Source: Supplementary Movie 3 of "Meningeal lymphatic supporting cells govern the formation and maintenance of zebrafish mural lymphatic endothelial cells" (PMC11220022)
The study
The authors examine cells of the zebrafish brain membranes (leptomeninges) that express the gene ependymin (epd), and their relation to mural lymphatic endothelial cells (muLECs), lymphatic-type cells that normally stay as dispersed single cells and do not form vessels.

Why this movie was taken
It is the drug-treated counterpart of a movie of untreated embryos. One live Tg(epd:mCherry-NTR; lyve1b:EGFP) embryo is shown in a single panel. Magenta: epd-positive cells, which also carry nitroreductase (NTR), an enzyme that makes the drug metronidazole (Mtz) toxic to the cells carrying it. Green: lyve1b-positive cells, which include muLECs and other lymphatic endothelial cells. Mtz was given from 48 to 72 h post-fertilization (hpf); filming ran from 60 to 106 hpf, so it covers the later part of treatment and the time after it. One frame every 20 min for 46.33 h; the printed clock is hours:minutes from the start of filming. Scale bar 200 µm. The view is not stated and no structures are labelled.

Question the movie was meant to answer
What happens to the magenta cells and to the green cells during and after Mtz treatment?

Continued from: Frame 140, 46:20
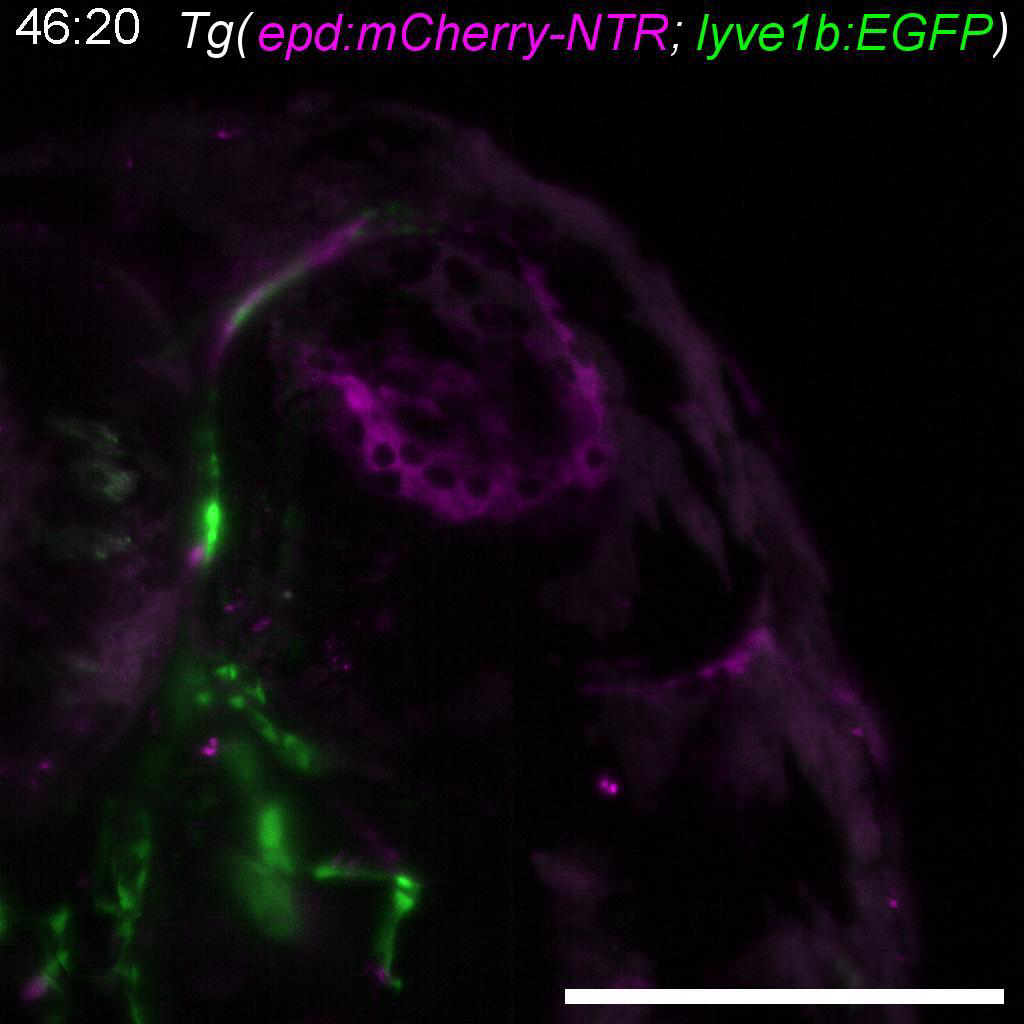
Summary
In the leptomeninges, epd-positive cells share space with muLECs and may support or guide them. Here, NTR in the epd-positive cells turns Mtz into a toxin. At 00:00, 12 h into treatment, those cells are already beaded; the last well-formed one collapses by 03:20, and no extended mCherry cell is visible by 07:00. The area of bright mCherry falls by about 85% by 11:20 and 97% by 29:20. The remaining debris moves and regroups, probably inside phagocytes.

Lyve1b-positive cells outlive this loss. Dim along the brain border at first, they form a bright cluster by 11:20, extend processes and link into a nearly continuous strip at 16:00–21:00. The strip then partly comes apart (24:40), without a demonstrable lumen. A tip cell sprouts behind the dome, turns at 25:20–29:20 and stalls. Only along the dome's upper rim does a cell set out, separating from its neighbour at about 40:20–41:40 after a slow advance.

mCherry returns in fixed places on the dome as a single faint ring from about 21:40 and a network from about 26:00, which forms a curved band of compact cells by 45:40.

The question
Mostly answered. Mtz treatment is followed by loss of the original epd-positive cells: 00:00, 02:40–03:20, 07:00 and 11:20 show beading, collapse and thinning debris. Epd-positive signal later returns to the dome (26:00–46:20), but not as a layer along the border or as a band across the brain behind the dome. Lyve1b-positive cells survive, gain signal along the border (00:00 against 11:20) and remodel (16:00–29:20), but few leave it.

The untreated movie shows what is missing. There, epd-positive cells form a continuous border and a band across the brain; lyve1b-positive cells run along the dome's rim from about 07:00, cross behind the dome between about 19:00 and 29:20 at roughly 13 µm/h, and settle on the dome by 34:20. In the treated embryo the crossing never starts and the rim route is only begun. This supports a need for epd-positive cells in muLEC exit more than in survival. Independent work also found muLECs lost and misplaced after epd-cell ablation at 5–7 days, but not in Mtz-treated larvae without NTR (PMC12047863).

Limits remain: one embryo of each kind is shown, there is no pre-drug frame, focus and position drift, and an NTR-negative drug control at this age is not shown. lyve1b also marks other lymphatic cells, so not all cells here need be muLECs.

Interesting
1. The only lyve1b-positive cell to set out along the dome does so beside a newly returned mCherry film: its front advances roughly 35 µm between 34:20 and 43:40 and then pauses. Returning epd-positive cells may restore local support, but the order could be coincidence; confidence is low. A second Mtz pulse at about 30:00, with tracking of this rim cell, would test it.

2. mCherry bead groups travel and regroup long after ablation, some at roughly 2 µm/min. Phagocytes are likely carriers; uptake by lyve1b-positive cells is unproven, although one mCherry body stays in the EGFP cluster from 08:20 to about 19:40. An mpeg1 reporter with high-resolution z-stacks would separate these, and macrophage depletion would test clearance.

3. Border cells also form a strip that later breaks up, and a ring-like cell, in the untreated embryo, so neither is peculiar to ablation. What differs is the exit: here the ring-like cell stays a bulb at the border (22:20–41:40) and the tip cell turns and stalls (25:20–46:20). Losing epd cells may remove a track or a directional cue; confidence is moderate for the track, low for its nature. Replacing epd-positive cells on one side, or tip-cell tracking in several treated and untreated siblings, would test it.

